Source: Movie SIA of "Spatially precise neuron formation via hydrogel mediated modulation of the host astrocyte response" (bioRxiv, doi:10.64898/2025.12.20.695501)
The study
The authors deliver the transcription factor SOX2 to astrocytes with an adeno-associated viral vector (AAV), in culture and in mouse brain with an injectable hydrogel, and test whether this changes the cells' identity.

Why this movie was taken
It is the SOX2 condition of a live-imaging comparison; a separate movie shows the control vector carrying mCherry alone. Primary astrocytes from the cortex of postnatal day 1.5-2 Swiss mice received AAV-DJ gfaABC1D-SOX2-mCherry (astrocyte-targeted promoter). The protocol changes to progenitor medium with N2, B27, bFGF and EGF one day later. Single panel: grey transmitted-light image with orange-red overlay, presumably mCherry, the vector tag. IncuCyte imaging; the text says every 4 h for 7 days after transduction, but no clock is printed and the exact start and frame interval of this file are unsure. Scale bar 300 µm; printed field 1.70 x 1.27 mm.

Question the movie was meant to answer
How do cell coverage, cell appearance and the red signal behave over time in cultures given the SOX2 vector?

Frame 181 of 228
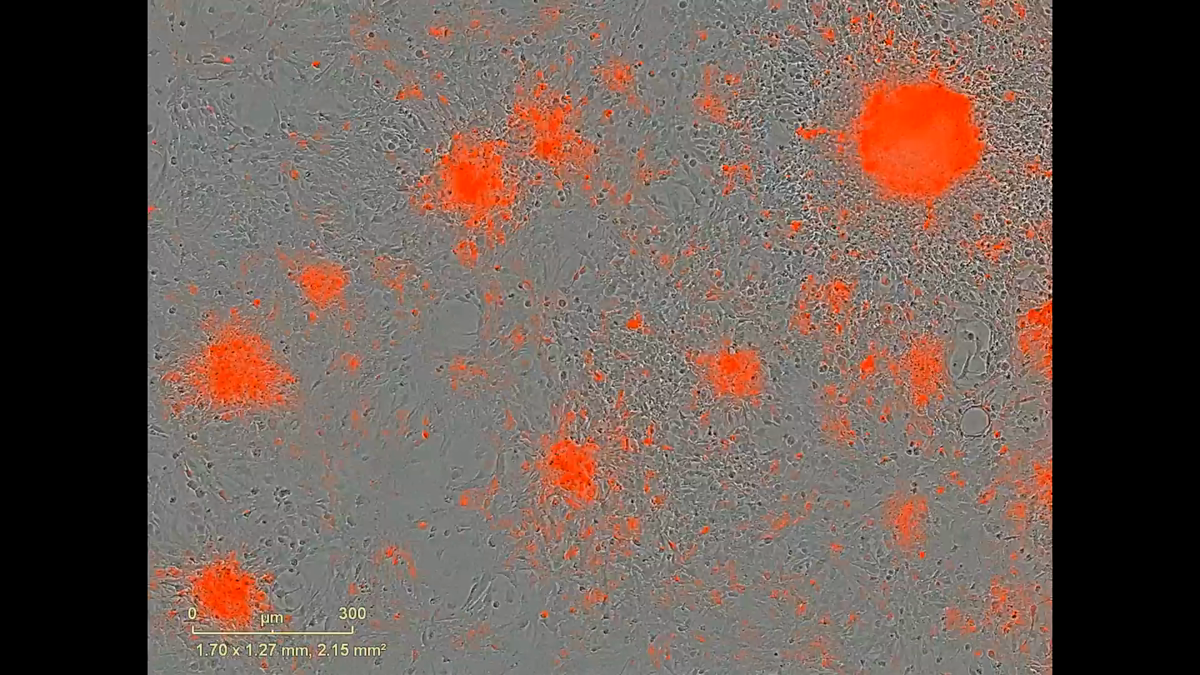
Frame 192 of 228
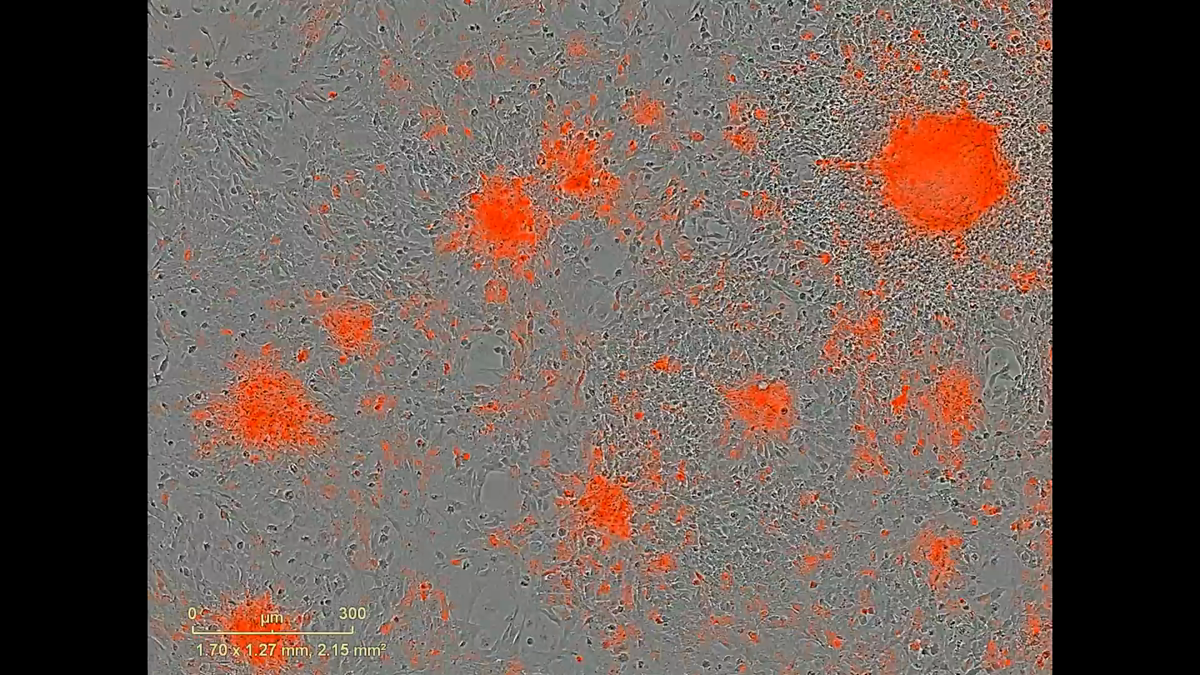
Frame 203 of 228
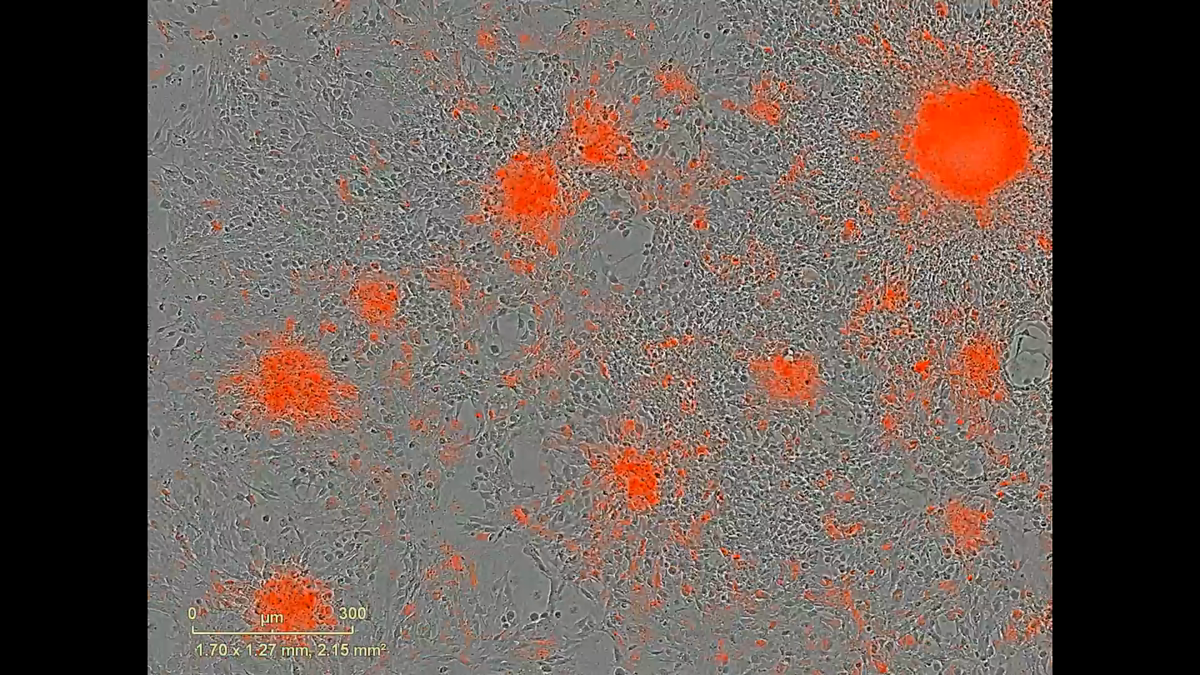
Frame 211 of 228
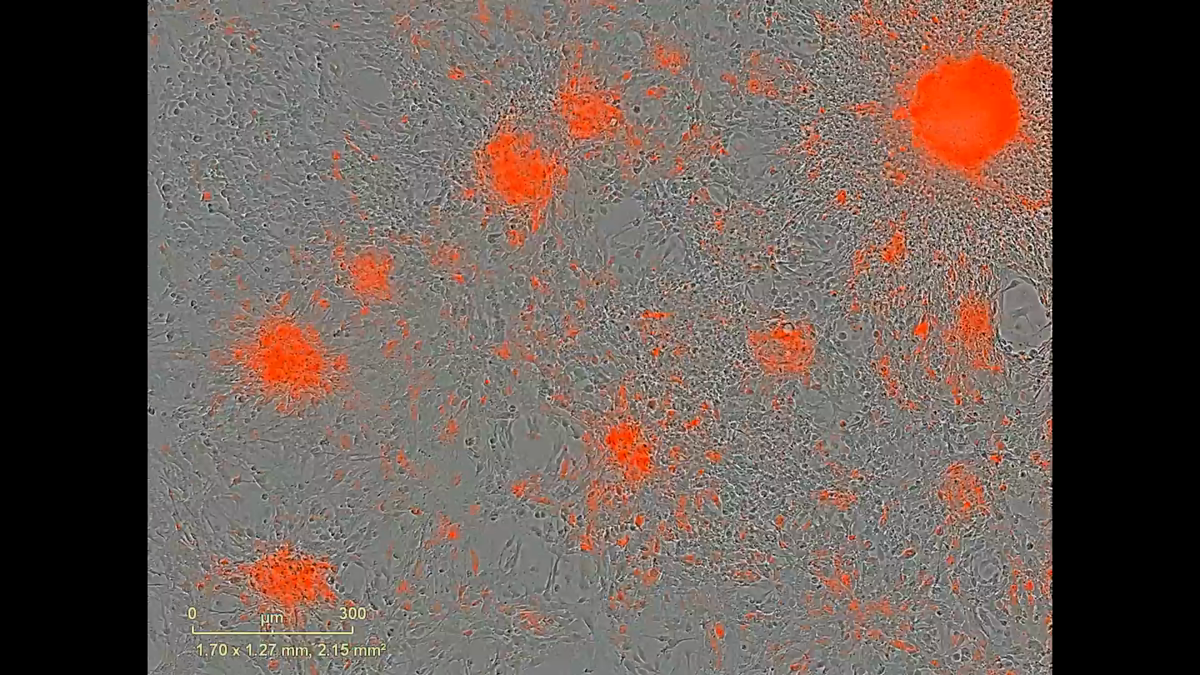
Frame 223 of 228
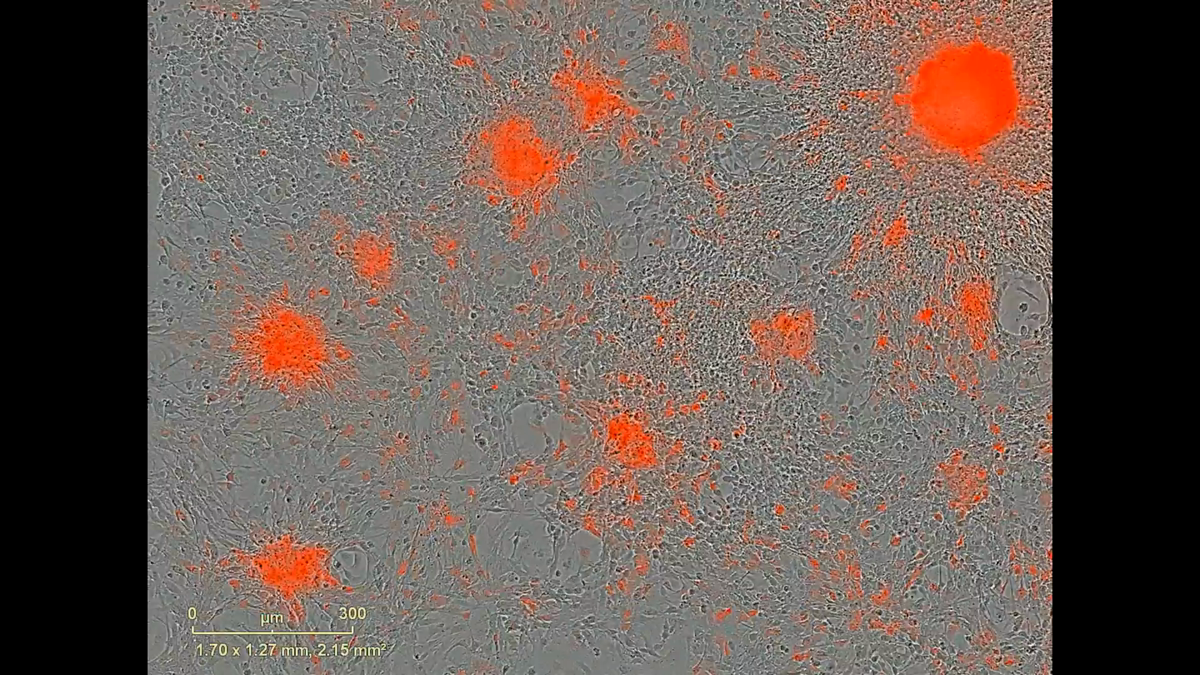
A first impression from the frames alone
Radial cell alignment develops around a shrinking cluster. Seen: rows of small cells, and then streaks of labelled cells, orient toward the largest cluster. The pattern reaches several hundred micrometres by the last images, while the cluster continues a narrowing that began near frame 97. The labelled patch by the right edge becomes a streaky band along the same direction. Inference: a contracting aggregate may tension cells or matrix and so guide neighbours. Outward streaming, or alignment from crowding alone, could give the same pattern. The lag of alignment behind narrowing is notable.

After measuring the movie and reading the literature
Cells align and creep toward one large cluster
Around one of eight cell clusters measured in a single SOX2 astrocyte culture, the largest one, nearby cells gradually turned to point at it in the last images while labelled material around it moved a few micrometres inward per image rather than streaming outward.

What is missing comes first. There is one SOX2 movie, no perturbation and no tracked cell. Of eight clusters measured, only the largest shows the pattern. The mCherry culture lacks it but stays too sparse to be a fair control, so dependence on SOX2 is untested.

At that one cluster the first reader saw correctly. The file has about 37 distinct images. From frame 112 to 190, texture around the cluster points in no special direction. It then turns radial over about five images, reaching 0.17 at 100-300 µm from the edge by frame 220, above all 80 random centres. The array peaks at 180-300 µm and fades by about 360 µm. A blind search of the field finds its best radial centre on the cluster. Top and right of the ring are out of view, and single steps are weaker: 3.8% of random centres match frame 208.

Narrowing is also real, from 259 µm at frame 100 to 214 µm at frame 220. It began about 15 images before alignment.

The movie also gives direction. After removing plate shift and rotation, labelled texture 80-290 µm away moves inward in all five late intervals, about 25 µm in total, and in four of five beyond all 200 random centres. One of 11 earlier intervals shows this. None of the seven other clusters draws material in consistently. Grey texture agrees in four of five intervals. Bulk outward streaming is therefore disfavoured. Two results cut against a tidy story: inflow is weakest at 196→202, when order first rises, and the left side hardly approaches the cluster in 202→214.

The cluster's own shrinkage is a poor motor: from 202 to 220 its radius falls about 5 µm while the sheet moves in about 18 µm. I infer, at about 50%, that the dense surrounding sheet condenses onto the cluster. Migration along radial fibres is the main rival. Tension was not measured, and plate handling overlaps the onset.

The paper uses the movie for proliferation only. Figs 1Di and 3C show fibres converging on or radiating from dense foci in fixed SOX2 cultures, without comment. Radial alignment requiring contractility is known in fibroblast sheets, and inward matrix motion without shrinkage in glioblastoma spheroids. What is left as new is the live timing and direction at one cluster: a new case of a known kind. Faster imaging of sparsely labelled cells around many clusters, with myosin inhibition and cuts across the rows, would decide it.

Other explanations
1. Active inward migration along radial fibres, about 25%. For: inward motion; fibres converge on clusters in Figs 1Di and 3C. Against: not separable at about 4 h per image; no cell tracked.

2. Outgrowth of radial processes or fibre bundles giving alignment, with inward motion secondary, about 15%. For: the same figures. Against: bulk displacement is inward. Unlabelled single cells moving outward would be missed.

3. Crowding alone, about 6%. For: density rises at the same time and the dense halo is only at this cluster. Against: net inflow, and the radial centre falls on the cluster.

4. Focus, plate handling or matching artefact, about 4%. For: plate shifts and fitted rotations of 4-13 mrad occur at 184→196 and 202→214, overlapping the onset; image contrast changes late. Against: inflow stays after the rigid fit, is absent at 7 other clusters in the same images, and alignment is visible by eye. Handling could still have triggered a real contraction.

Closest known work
Nearest: PMC8478414 (opened, passages): confined fibroblast monolayers align radially, needing contractility and adhesion, with a condensation tendency. Same: radial order in a contractile sheet. Differs: fibroblasts at a pattern boundary, no central cluster, alignment not caused by oriented migration.

PMC11069407 (opened, passages): glioblastoma spheroids draw collagen inward whether they shrink or swell; it describes a dense rim with radial alignment farther out. Differs: 3D matrix, tumour cells, not a surrounding cell sheet.

PMC8129100 (opened, passages): rat neuron-astrocyte 3D cultures aggregate, contract and align along the long axis. Differs: geometry, no SOX2.

PMC8337086 (opened, passages): net inward flow at half-integer orientation defects in mesothelium. Differs: no cluster.

PMC13738475 (abstract only): fibroblast spheroids pull radially inward on collagen. PMC11049274 (opened, passages): astrocyte reversal to progenitors; passages seen do not mention the pattern.

Left as new: live timing and direction (inflow together with radial order, long after cluster shrinkage began) around one cluster in a SOX2 astrocyte culture.

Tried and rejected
First cluster segmentation merged red surroundings and gave wrong widths; replaced. Coarse displacement windows touched the cluster edge; repeated with smaller windows, grey channel, random-centre null and synthetic control, rigid fit and sectors, and seven other clusters.

Measurements against the reading: 7 of 8 clusters negative; 196→202 inflow marginal in red and absent in grey; order at 208, and in the narrower ring at 214, within the random range; left sector shows no clear approach relative to the cluster in 202→214; slowing near the edge differs between methods (190→196 is fastest near the edge) and may be biased by windows locking on the cluster; one earlier inward interval (154→160) came without alignment; early radial scores of 0.05-0.08 (frames 4-106) sit at the margin of chance and were not counted; the control's last images reach 0.04. Searches for neural defects and asters gave no nearer match.

